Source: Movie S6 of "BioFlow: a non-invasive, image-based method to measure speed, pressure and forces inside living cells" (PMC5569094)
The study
The authors develop software that combines optical flow with a fluid model of the cell interior to estimate velocity, pressure and forces from fluorescence movies. They test it on trophozoites of the amoeboid parasite Entamoeba histolytica (strain HM1:IMSS).

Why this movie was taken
It is a short 2D extract from a longer recording (Movie S4) of one untreated, freely moving parasite, used as example input for the method. The caption says it holds two consecutive images; the file has 12 frames, so they are probably repeated. Single greyscale panel: spinning-disk confocal, one plane, 63x objective. Brightness is fluorescent Cytochalasin D (Bodipy conjugate, 50 nM), which binds actin filaments and labels the actin bulk inside the cell, not the outer membrane; the authors report that this dose does not alter motility. Exposure was 50-100 ms, with no added delay; the exact frame interval is not stated. Pixel size 0.16 µm, so the field is about 32 µm wide if not rescaled. No printed clock or scale bar.

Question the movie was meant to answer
How do the cell outline and the labelled material inside it change between two successive images?

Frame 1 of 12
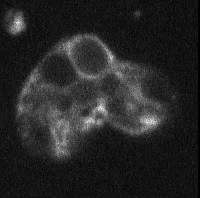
The system is a single *Entamoeba histolytica* trophozoite, an amoeba that crawls by coupling a contractile actin-myosin cortex to a fluid, vacuole-filled cytoplasm. Other work on this parasite on plain glass finds that it advances with blebs and pseudopods, and that pressure gradients across the cell help fill these protrusions (PMC11302856). In blebbing cells generally, the membrane comes away from the cortex, cytoplasm pushes it outward, and a new cortex then forms beneath it (PMC12699424). The experiment asks whether shifts of outline and internal actin between two images can reveal that flow, and so the pressure and forces behind it.

The cell is already strongly polarised in shape and actin. Labelled cortex lines much of the rounded body, while dense actin gathers at the concave notch between the lobes, in an elongated mass in the opposite lobe, and near the tip of the side lobe. The notch may be a contracting or folded region. Large compartments exclude the probe; the roundest has a distinct actin-rich rim, suggesting a vacuole or phagosome, though a nucleus cannot be excluded for any one of them without another marker.

Beside the side lobe, a dim, weakly bordered bulge lies outside a brighter actin band. This fits a young bleb beyond the old cortex, but an out-of-focus lobe could look similar, and one frame cannot show whether it is expanding or retracting.

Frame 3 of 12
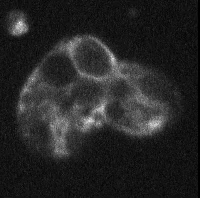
The parasite is pushing cytoplasm through the neck into its side lobe while the far cortex holds its place. The dense actin near the lobe's tip advances about 0.9 µm, and the dim outer bulge extends by roughly 0.5 µm. The far cortex hardly moves and the notch actin shifts only about 0.2 µm, so this is local protrusion rather than drift of the whole cell.

The interior moves the same way, and fastest in the neck: a probe-poor compartment there is carried about 1.8 µm toward the lobe, twice as far as the tip actin. The actin-rimmed compartment shifts about 0.4 µm and lengthens by some 8% without widening. This suggests pressure-driven flow funnelled through the neck. Cortical contraction elsewhere probably powers it; the only hint is that the outer edge of the opposite lobe draws in by a few tenths of a micrometre.

The outward movement favours an expanding bleb over a retracting one, and in the longer recording this bulge has been growing over the preceding images. The actin band behind it moves forward too, and the probe signal inside the bulge, though still dim, rises by about 60% above background, so labelled cytoplasm or actin is probably entering. No continuous new cortex is visible along its edge yet.

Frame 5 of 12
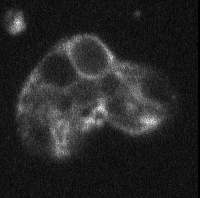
The side lobe now sits farther back, but this is almost certainly not a retraction by the parasite. Its tip and dense actin patch lie somewhat under 1 µm nearer the body, the outer bulge is shorter, and the actin-rimmed compartment is rounder again. All of this undoes the previous step and matches the starting arrangement down to fine detail, as expected if the file has looped back to the first of its two images. A real elastic recoil would not restore so many structures, and the free particles outside the cell, together.

The pair therefore gives one displacement, not a cycle of protrusion and retraction. The far cortex and notch actin hold nearly still while the lobe and neighbouring compartments shift, which supports local cytoplasmic flow toward the lobe. Actin inside the lobe also changes: a small internal spot seen here is diffuse in the extended image, perhaps through remodelling or movement out of the focal plane. Within this file the bulge's expansion rests on that single step, but it continues the growth seen just before it in the longer recording, so a bleb is the best-supported reading; without a membrane marker, detachment from the cortex is not shown directly.

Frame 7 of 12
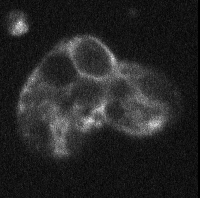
The parasite shows its lobe-extended state again, in an arrangement matching the earlier extended image, so this is almost certainly the same step replayed rather than a second protrusion. No rhythm or rate can be inferred from it.

The repeat makes the deformation clearer. Displacement is close to zero at the far cortex, about 0.2 µm at the notch actin, about 0.9 µm at the lobe's tip patch, and largest, about 1.8 µm, at a probe-poor compartment in the neck. The interior of the neck therefore outruns the front it feeds, which a fluid squeezed through a narrow passage into a wider lobe would do, while the notch actin stays in place, perhaps as an anchor. The actin-rimmed compartment lengthens toward the lobe, as if drawn along by the same flow.

The opposite lobe's outer edge draws in by a few tenths of a micrometre, which could reflect contraction driving the flow. Drift of the whole field does not explain it, because two particles outside the cell shift in nearly opposite directions and the far cortex stays put. The inward shift is small compared with the blur of the edge, though, and passive emptying of that lobe would look the same. The outer bulge still lacks a continuous actin edge.

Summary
*Entamoeba histolytica* moves by coupling a contractile actin cortex to fluid cytoplasm. On plain glass, other work finds pressure gradients that help fill its blebs and pseudopods (PMC11302856). Here, between frames 1 and 3, the parasite pushes out its side lobe: the dense actin near the tip advances about 0.9 µm, and the dim bulge beyond the actin band extends by roughly 0.5 µm and gains probe signal. A probe-poor compartment in the neck is carried about 1.8 µm the same way, twice as far as the tip actin, and the rimmed compartment lengthens by some 8%. The far cortex and notch actin move little, while the opposite lobe's outer edge draws in by a few tenths of a micrometre. Together this suggests pressure-driven flow through the neck into a growing bleb.

Frame 5 matches frame 1 and frame 7 matches frame 3 down to fine detail, so the file repeats one step. The two images are consecutive in the longer recording (Movie S4), in this order. There the bulge opens a few images earlier, keeps growing, and brightens steadily over about ten images, with an actin-rich arc in its outer part two to three images after this pair. The interval is unstated, so no speed follows.

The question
The parasite's outline changes mainly at the side lobe and its outer bulge, which extend, while most of the rounded body stays put and the opposite lobe draws in slightly. Inside, tip actin, the actin band and nearby compartments shift toward the lobe, fastest in the neck; the rimmed compartment elongates, and a small actin spot in the lobe becomes diffuse. Frames 1 and 3 show this; 5 and 7 only repeat it. The movie answers the question in this plane: the displacement is clear, but one plane cannot fully separate flow from movement through focus, the probe does not mark the membrane at the bulge, and pressure and force cannot be read directly from the images.

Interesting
First, the actin band behind the bulge persists and moves forward while the space beyond it becomes less dark (frames 1 and 3). A detached cortex may be carried forward as cytoplasm leaks past it. The steady filling in the longer recording argues against a passing focus change. Confidence is fairly high for an expanding, filling bleb and moderate for the leaking cortex; membrane and cytosol markers imaged in 3D would test it.

Second, the notch actin stays nearly fixed beside a neck whose contents move farthest of all. It could be an adhesion, a contractile hinge or simply a fold. Confidence is high that it barely moves but low about its role; myosin II labelling, traction or adhesion imaging, and local laser ablation would help.

Third, the opposite lobe draws in as the side lobe fills. In the longer recording this inward movement continues over many images while the front advances, so it is probably real. Whether the lobe contracts and drives the flow, or empties passively, is open; myosin II imaging or inhibition would tell them apart.

Fourth, the rimmed compartment deforms with the neighbouring cytoplasm, so its boundary is compliant and could act as an internal gauge of stress. Confidence is moderate for the shape change, because tilt could mimic it, and low for the gauge. Fast volumetric imaging with vacuole, phagosome and nuclear markers would identify the compartment and show whether its volume is conserved.

